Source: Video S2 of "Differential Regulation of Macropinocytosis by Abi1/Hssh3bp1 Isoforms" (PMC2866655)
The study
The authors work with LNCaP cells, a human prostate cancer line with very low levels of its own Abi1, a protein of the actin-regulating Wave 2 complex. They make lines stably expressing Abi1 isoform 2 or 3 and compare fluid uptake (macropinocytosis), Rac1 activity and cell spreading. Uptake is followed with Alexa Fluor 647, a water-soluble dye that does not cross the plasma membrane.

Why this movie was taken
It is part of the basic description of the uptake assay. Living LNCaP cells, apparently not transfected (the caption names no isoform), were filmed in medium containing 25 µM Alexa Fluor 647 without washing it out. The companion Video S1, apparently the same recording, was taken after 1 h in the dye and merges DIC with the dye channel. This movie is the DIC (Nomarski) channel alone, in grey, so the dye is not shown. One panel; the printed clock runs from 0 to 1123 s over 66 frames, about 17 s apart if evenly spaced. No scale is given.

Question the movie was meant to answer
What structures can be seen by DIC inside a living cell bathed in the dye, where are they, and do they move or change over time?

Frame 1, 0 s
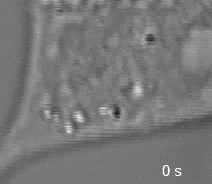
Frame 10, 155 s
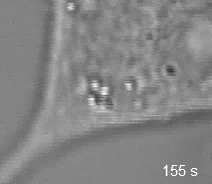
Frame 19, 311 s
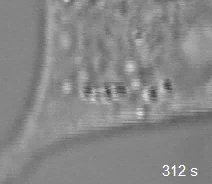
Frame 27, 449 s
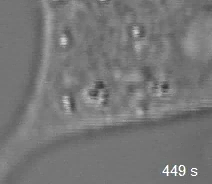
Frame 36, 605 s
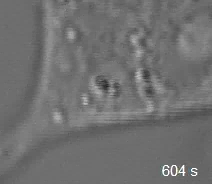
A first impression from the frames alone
The granule population shifts from mostly bright bodies to mostly dark, dye-type bodies. The notes put low counts of dark bodies down to overlap. At 0-52 s, however, the granules are already well spread, and most are bright with only about two clearly dark. At 898-985 s they are spread again and at least five are dark. Overlap alone does not explain a difference between two dispersed states. Three explanations are possible: fluid compartments gathered here from other planes or regions, some granules took up fluid and lost refractive index, or a slow focus change altered their contrast. Other granules are still bright at the end, which argues against a simple global contrast inversion. If real, this would be accumulation of ingested fluid in a hub over minutes, with no ruffle at the edge.

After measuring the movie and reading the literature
Dye-filled vesicles gather in one cell corner
In one filmed prostate cancer cell, the imaged slice of one corner came to hold about twice as much swallowed dye and more dark vesicles over 15 minutes, but bright granules became as much more numerous and none was shown to turn dark.

What is missing comes first. There is no z-stack, no second time-lapse cell, and no granule could be followed through the crowded frames. Everything below rests on one cell, with 4 early and 6 late frames.

Part of the observation holds. Dark peaks inside the cell body double, from 3.5 to 7.3 per frame, and every late frame exceeds every early one. The detector finds none in the medium. But bright peaks double too, so the dark share stays at one half, and dark outnumbers bright in 0 of 66 frames. Haloes inflate the bright count, so the true balance may have moved somewhat more. On the hub itself the balance turns dark in mid-movie and then back. 'Mostly bright to mostly dark' is therefore too strong.

The first reader asked for the dye test. The companion film is the same recording with dye. In a window fixed to the cell corner, mean dye rises from 9.1 to 19.3 grey levels, with all late frames above all early ones. It survives scaling to the outside dye and four boundary masks; a control strip does not rise. This went against my earlier reading, which used dye over the whole interior and found no difference. Both results stand: the corner gains in the imaged slice, the whole field does not clearly gain. A moving disc on the hub gave a mixed answer (area up, mean unchanged).

Dark and bright bodies differ in dye all through the film, which argues against simple contrast inversion. Yet fewer than half of late dark peaks (21 of 48) have strong dye, and dye per dark body falls, so dark does not always mean dye. Dark dye bodies are present elsewhere early on. Conversion of a bright granule was never seen.

The cause is open. Compartments may have moved into this corner, or the imaged plane or cell height may have changed: the lower edge gap, a round body and edge contrast all drift. Half of the early bright bodies (15 of 29) lie in the thin rim, where outside dye hides any content. New uptake is possible but no entry was seen.

The source paper reports the dark-dye match and dye-rich extensions, with Fig 2B, Fig S1 and Video S3, not this time course. Phase-lucent vacuoles filling with fluid marker are known. What remains is a modest single-cell case: local gathering of dye compartments in the imaged slice, mechanism untested.

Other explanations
1. Slow change of imaged plane or cell height brings another set into view (about 0.35). For: the lower gap between DIC and dye edges goes 16 to 26 to 12 px, the fast part coinciding with the fast rise in hub dye (inference); a round body turns from disc to ring, edge contrast drifts (bright 0.20 to 0.28, dark 0.17 to 0.13), bland cytoplasm texture rises. Early bodies at the boundary are hidden by saturated outside dye. Against: left gap is nearly steady (24 to 22 px). Cannot be separated from transport in depth. 
2. New uptake from the medium (about 0.10). For: cells sit in dye and Fig 2C shows uptake continuing after 1 h. Against: field-wide dye does not differ early v late; no entry event seen. 
3. Bright granules take up fluid and turn dark (about 0.04). For: around frames 18-19 bright hub bodies give way to a row of dark-centred ones. Against: dye at the hub does not rise across frames 15-20 by eye; no body tracked through a sign change; bright peaks increase. 
4. Global contrast inversion or counting noise alone (about 0.06). Against: dark/bright dye difference persists in every window, bright granules remain, zero false peaks outside.

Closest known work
PMC2866655 (opened, passages and figures): nearest; same recording, same dark-dye match and dye-rich extensions. Left over: the time course, in one cell. PMC6169148 (opened, passages): drug-induced phase-lucent vacuoles in SW480 cells fill with Lucifer yellow and fuse; same optical link to fluid, different cell and treatment, no corner gathering in the passages read. PMC2726762 (opened, passages): macropinosomes followed live in macrophages through Rab stages; ruffle-born, no such shift in the passages read. PMC6922317 (opened, passages): refractive-index imaging of lipid droplets and endocytic structures; method context only. PMC4179697 (not opened, abstract only): review of macropinosome maturation.

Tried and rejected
My first report called the finding an artefact, resting on field-wide dye; the missing hub-only test went against that, so it is withdrawn. The first dye count used a loose mask that merged edge dye, and its whole-region DIC count gave falling dark peaks (rho -0.32) at a low threshold that also caught texture and did not follow the cell. A check gave no output and was rerun as checks. Other thresholds and scales also show dark and bright peaks rising together late. Tracking single granules by eye failed on overlap. Dark count also follows how dispersed the granules are (rho 0.51), so overlap explains part of the change.

